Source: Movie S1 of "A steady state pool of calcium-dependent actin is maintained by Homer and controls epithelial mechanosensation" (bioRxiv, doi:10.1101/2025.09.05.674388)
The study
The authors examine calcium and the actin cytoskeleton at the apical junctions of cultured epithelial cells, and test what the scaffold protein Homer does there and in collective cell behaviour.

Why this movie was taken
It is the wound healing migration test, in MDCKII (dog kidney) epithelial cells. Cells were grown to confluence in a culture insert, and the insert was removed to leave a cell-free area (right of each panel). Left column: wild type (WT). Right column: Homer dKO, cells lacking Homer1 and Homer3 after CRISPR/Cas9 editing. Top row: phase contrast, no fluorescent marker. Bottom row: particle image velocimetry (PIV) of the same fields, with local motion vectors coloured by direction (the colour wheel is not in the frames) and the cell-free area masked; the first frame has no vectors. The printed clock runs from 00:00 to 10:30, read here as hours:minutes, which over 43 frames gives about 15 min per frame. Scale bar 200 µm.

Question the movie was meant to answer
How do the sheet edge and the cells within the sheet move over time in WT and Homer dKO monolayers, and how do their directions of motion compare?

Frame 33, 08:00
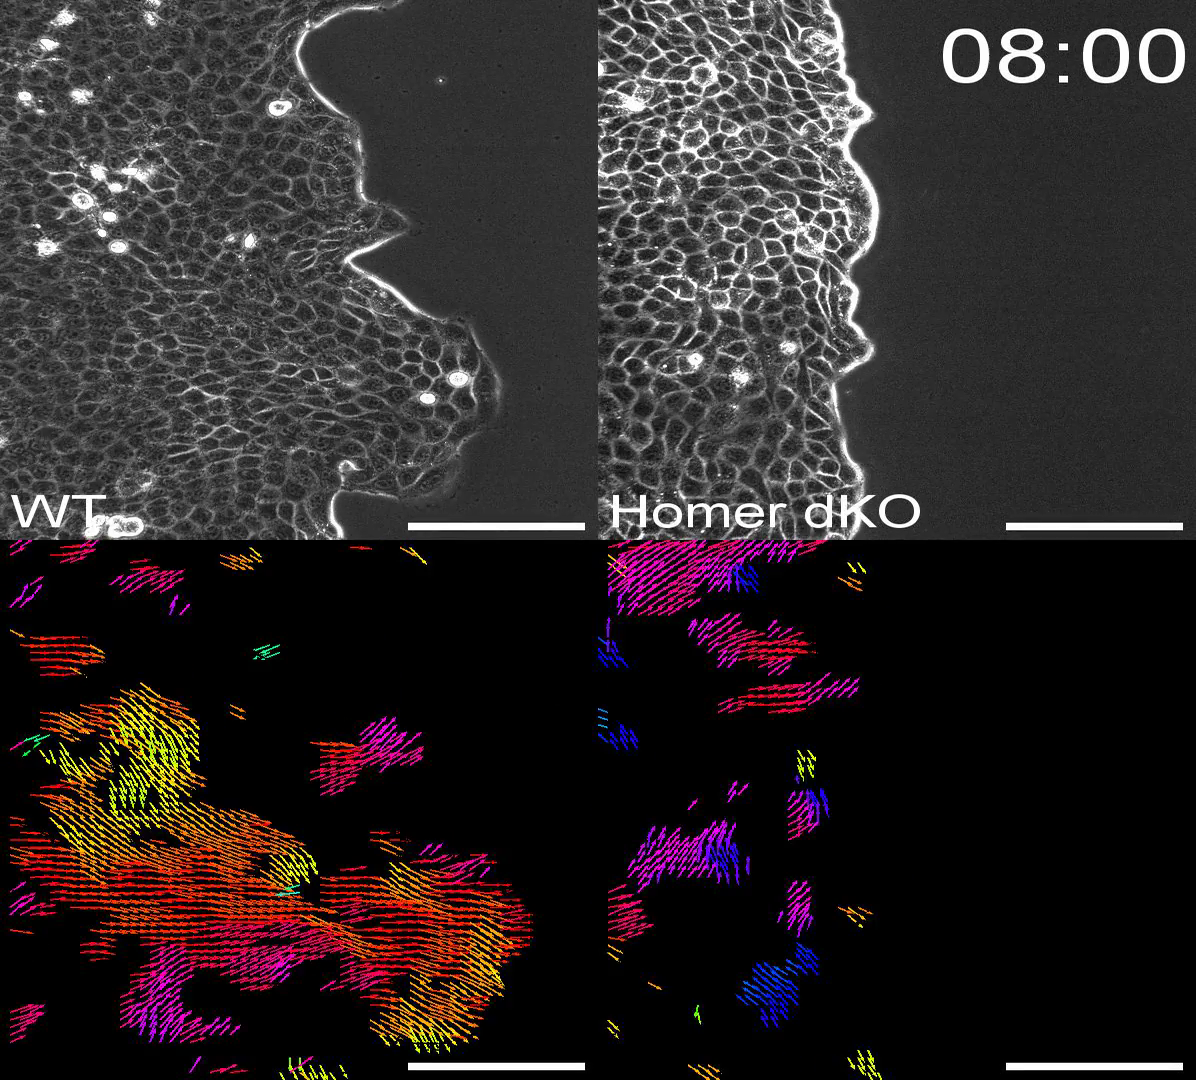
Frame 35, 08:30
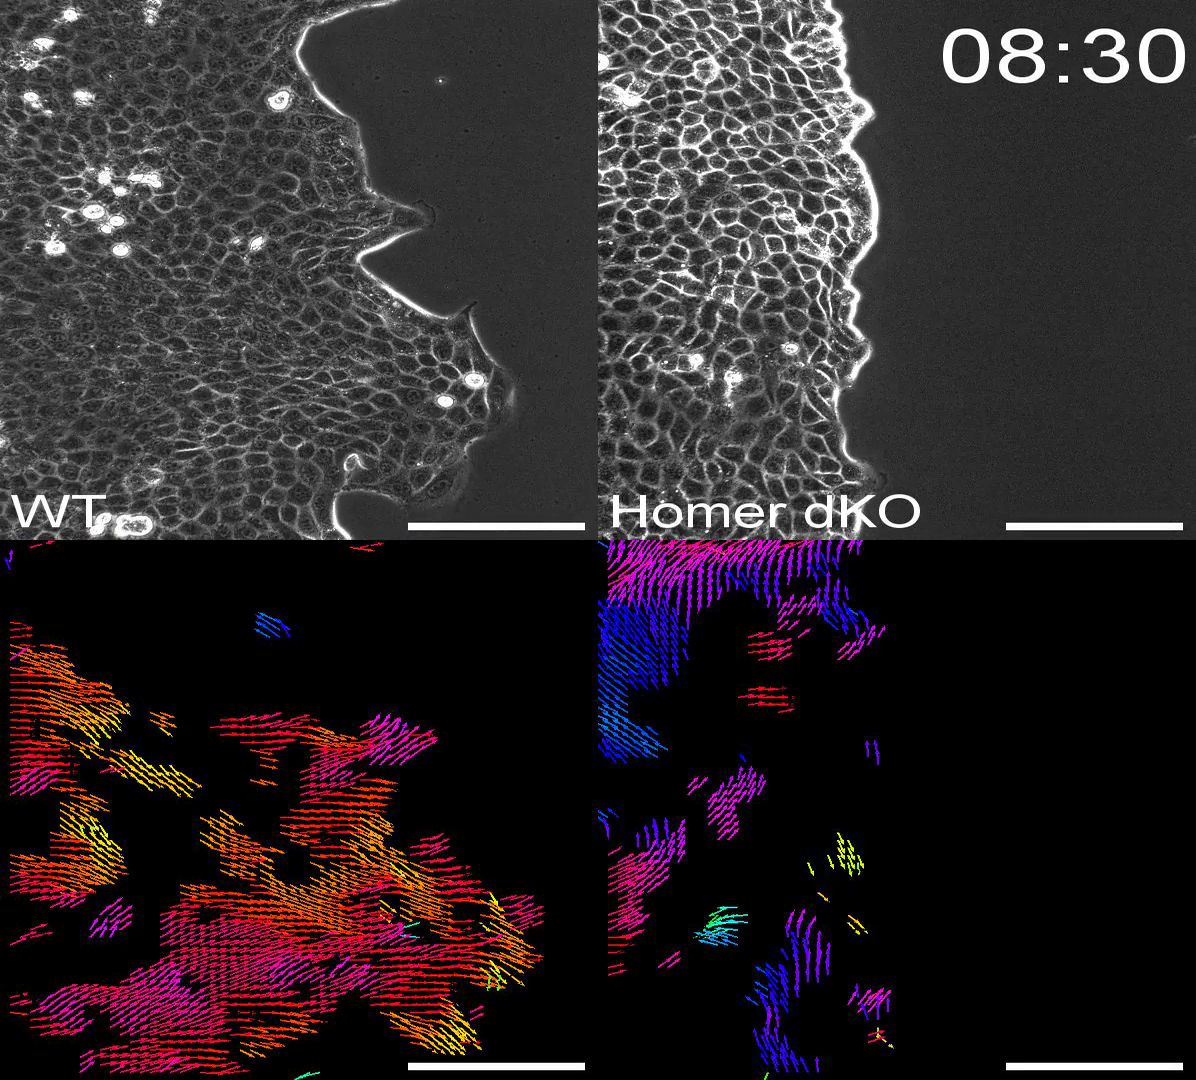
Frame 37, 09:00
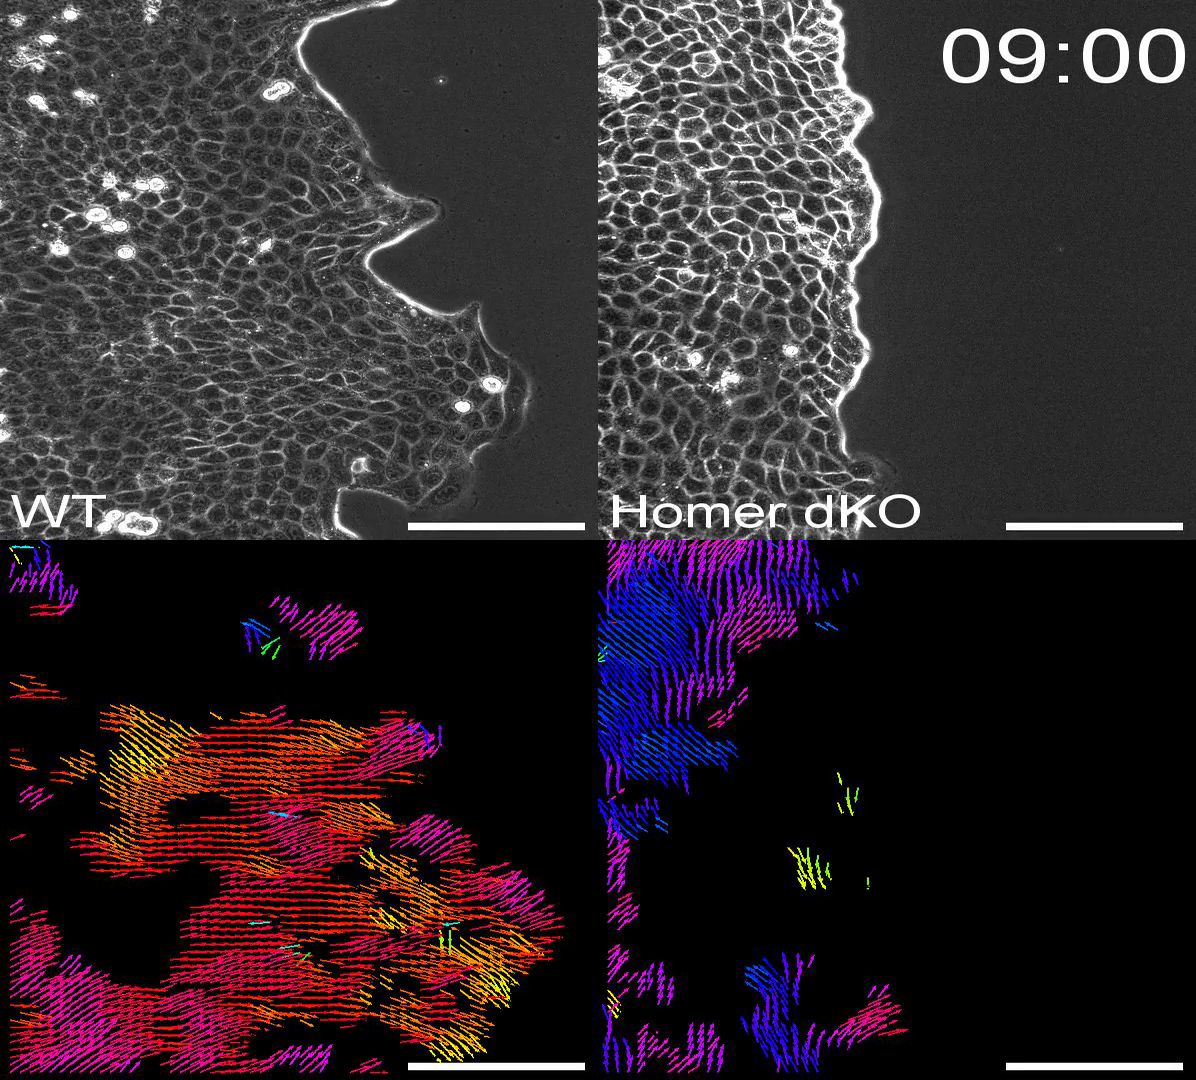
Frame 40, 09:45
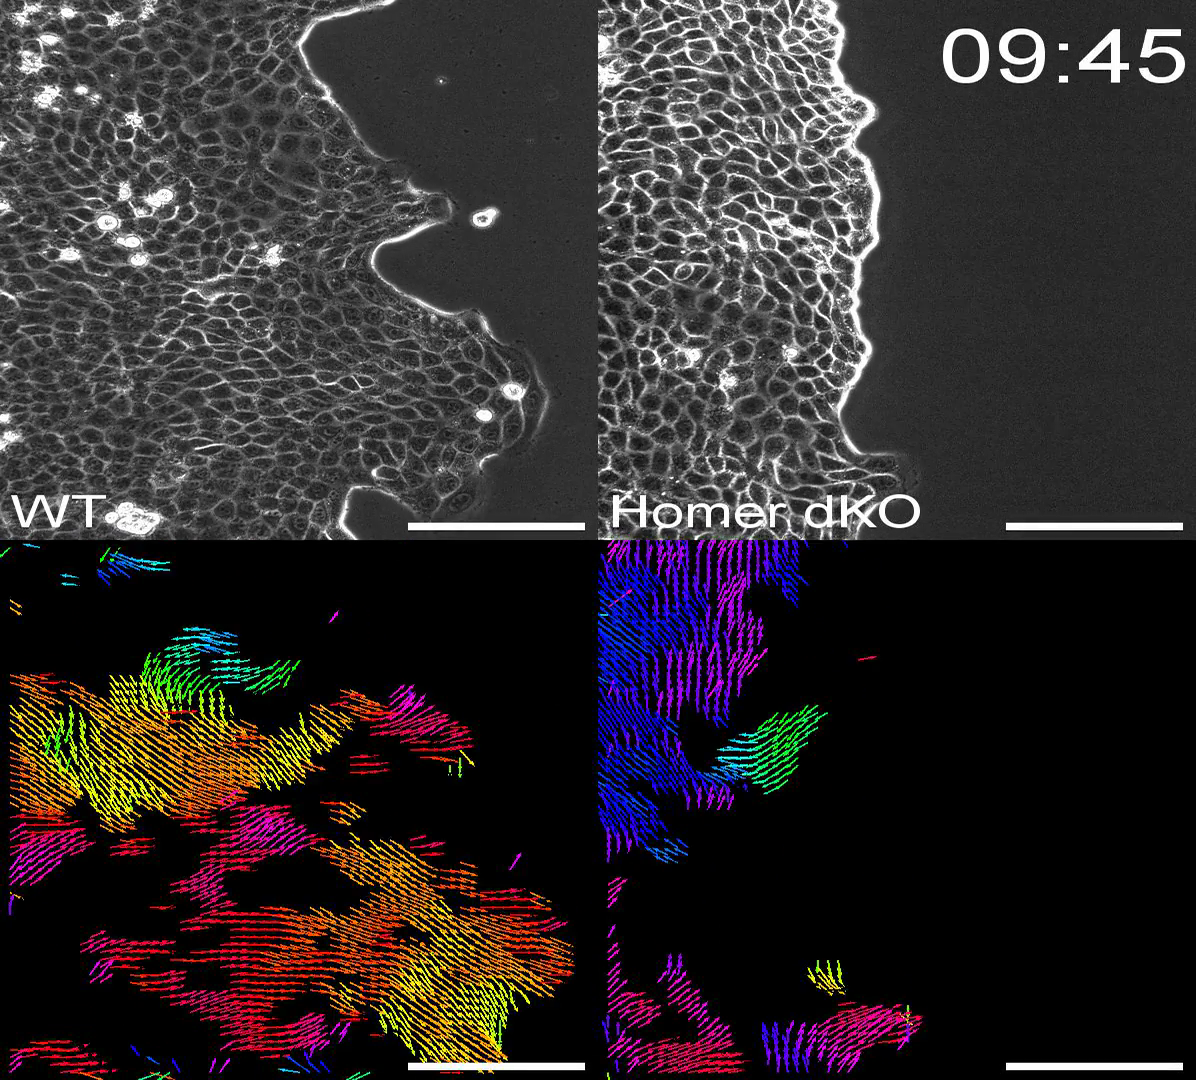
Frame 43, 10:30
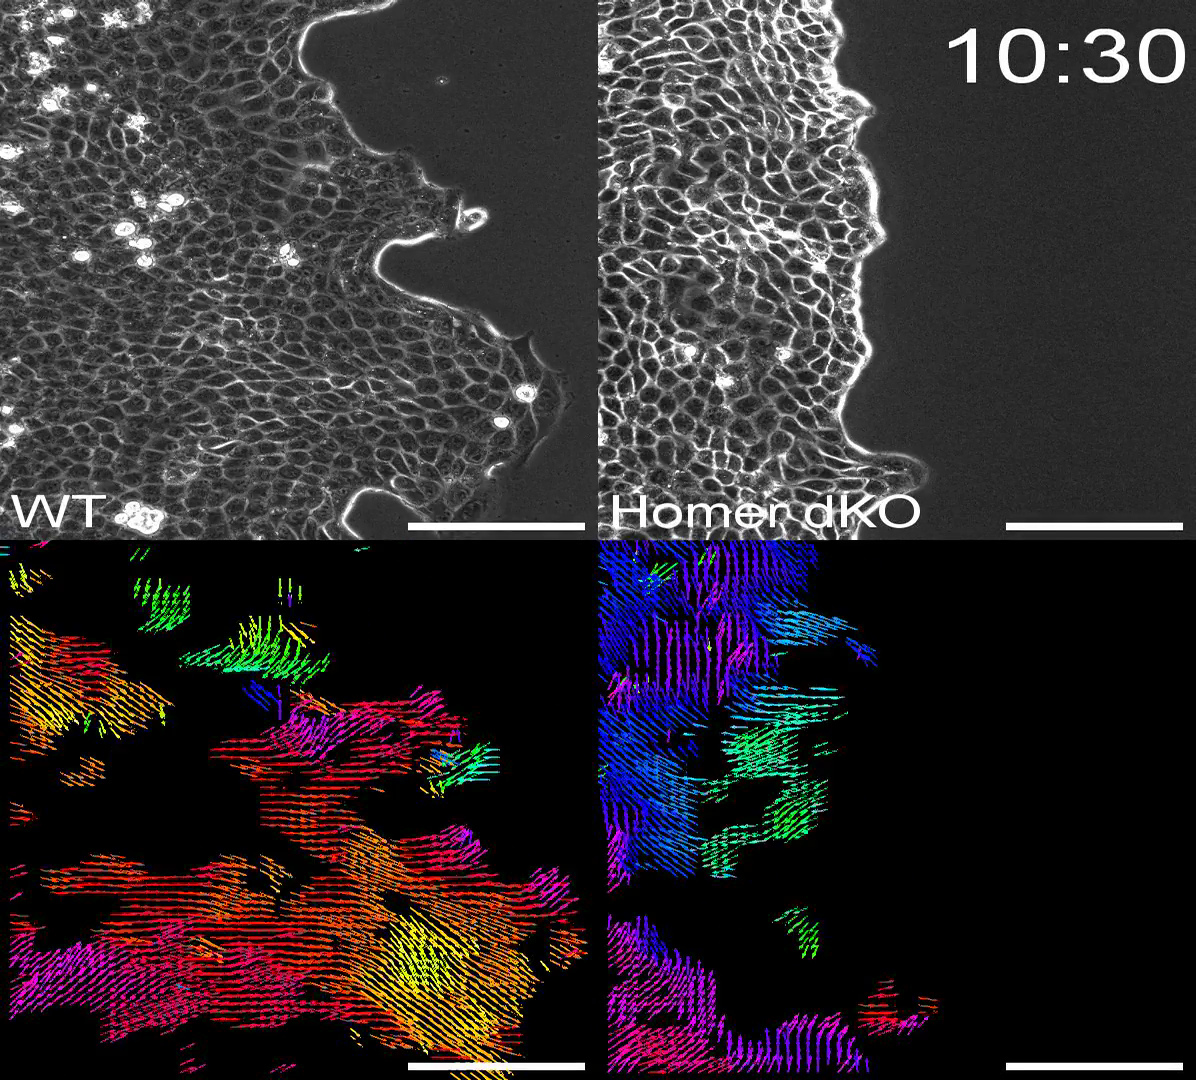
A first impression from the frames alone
One dKO site escapes arrest about eight hours late and then advances near WT speed. A broad thin lamellipodium appears by 08:30 and extends about 70 µm by 10:30, drawing cells into files behind it, after hours in which the border hardly moved. WT started its lobe at 00:15. The defect may therefore be a long, variable delay or a threshold for outgrowth, not an inability to spread or pull. Guess: a rare local event, such as a drop in margin tension or a calcium change, lets one site pass the threshold. Incomplete editing or one unusual cell is another possibility.

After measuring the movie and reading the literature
Homer-less edge bulges early; late finger not unique
A finger does grow late from the nearly still edge of a cell sheet lacking Homer, but it is one of four outgrowths there, the first starting within 15 minutes, so this single movie does not show a long delay followed by escape.

What cannot be tested comes first: there is one field per genotype, no other movie, no tension or calcium signal, and no rescue. The comparison the claim needs, onset times and later speeds over many edges, cannot be made.

When the insert is lifted, wild-type MDCK cells push out a broad lobe within 15 minutes, while the Homer-less border scarcely moves. The first reader noticed one place on that border that grows a finger after eight hours and read it as escape from arrest.

The finger is real. A thin lamellipodium appears at 08:00-08:15 and the front advances 55-65 pixels by the end, with elongated cells in files behind. Its speed is about 70-85% of wild type's. The quoted 70 µm is probably twice too large: the movie's bar is labelled 200 µm, but the paper's figure and published velocities fit 100 µm.

It is not the only site. All four dKO sites I counted protruded: one ruffled at 00:15, a second grew from about frame 14, a third made a lamellipodium at frame 26, and the finger came last. Two of the four clearly stopped, one paused and resumed, and the finger's fate is open: its leader cell slowed from 8 to 1 pixels per frame, yet the rim trace still gained 32 pixels in the last hour. So the border was not uniformly arrested. Growth past 15 pixels is nevertheless much later than in wild type (median frame 28 against 9, and 40% of rows never), so delayed productive outgrowth is not excluded.

Nor is stopping a mark of the mutant: two of four wild-type stretches stopped as well. What differs here is mostly size, 27-75 pixels against 42-296. Movement reaches back poorly behind the upper half of the finger (17 to 1.7 pixels/h within 70 pixels; wild type 38 to 26) and at one other dKO site, but not at a third, and a small wild-type site decays too. Below the finger many cells move together sideways toward it.

The paper prints this finger in Figures 3B and 3D and describes poor coordination there. I found no onset timing or mention of the earlier outgrowths. Staggered, follower-dependent leader emergence is known in MDCK sheets (PMC6110746).

My reading, about 60% likely, is ordinary staggered leader emergence on an edge whose outgrowths are smaller. A threshold followed by near-normal growth keeps about 20%. The cause is untested.

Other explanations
1. First reader's view: a long variable delay or threshold for productive outgrowth, then near-normal advance. About 20%. For: front at 70-85% of WT speed; the 15-px threshold is crossed much later in dKO. Against: protrusion itself begins at 00:15 at one dKO site; two earlier sites stopped after 27-32 px; what happens after the last frame is unknown. The needed test, onset times and post-onset speeds over many edges, cannot be run here.
2. dKO-specific failure to sustain outgrowths and recruit followers. About 15%. For: two dKO sites stopped small; steep follower decay at 2 of 4 dKO sites; leader deceleration. Against: 2 of 4 WT sites stop too; decay absent at y~220; sideways flow feeds the finger.
3. Unedited or unusual leader cell. About 4%. Two neighbouring cells share the lamellipodium and other dKO sites make lamellipodia; genotype is not visible.
4. Local drop in margin tension or calcium change as trigger: cannot be tested, no such signal in the movie.
5. Drift, focus or label artefact: about 1%; the finger is in Fig 3B and 3D without the label.

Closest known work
Source preprint 10.1101/2025.09.05.674388 (opened): same finger, reported as poorly coordinated; no timing or earlier outgrowths.
PMC6110746, Vishwakarma 2018 (opened, passages; nearest published): in MDCK wounds leaders appear after about 30-45 min and a second set after about three more hours; raised traction in followers 2-6 layers behind precedes them. Same: staggered leader emergence linked to followers. Differs: no Homer; traction measured. What is left as new is only a description: onset times and sizes of four outgrowths on one Homer dKO edge. Cells behind the finger moved back at about 4-9 px/h at frames 28-34, but similar backward runs occurred elsewhere, so no precursor is claimed.
PMC12527913 and PMC4831833 (abstract openings only, not opened): edge curvature and migration mode; confinement geometry and MDCK edge speed.
Searches returned no other paper on Homer in epithelial wound migration.

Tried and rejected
My own earlier reading, dKO-specific start-and-stall with 3 of 3 earlier sites stalling: an event table gave 2 clear stops plus one pause-and-resume in dKO, and 2 of 4 WT sites also stopped; withdrawn. Weak follower recruitment as a general dKO feature: 2 of 4 sites only. Backward flow as precursor: r about -0.25 at 3 h lag against shift-null sd 0.08, one field, slow autocorrelation, backward runs elsewhere. Density confound: crude spacing 25.4 px WT, 26.3 px dKO at the start, so no gross difference. First edge detectors failed; a check's was unreliable for the dKO rim; a check's failed for WT, whose edge comes from checks. A check returned NaN and was redone in a check. Block matching recovered a synthetic 6 px shift.

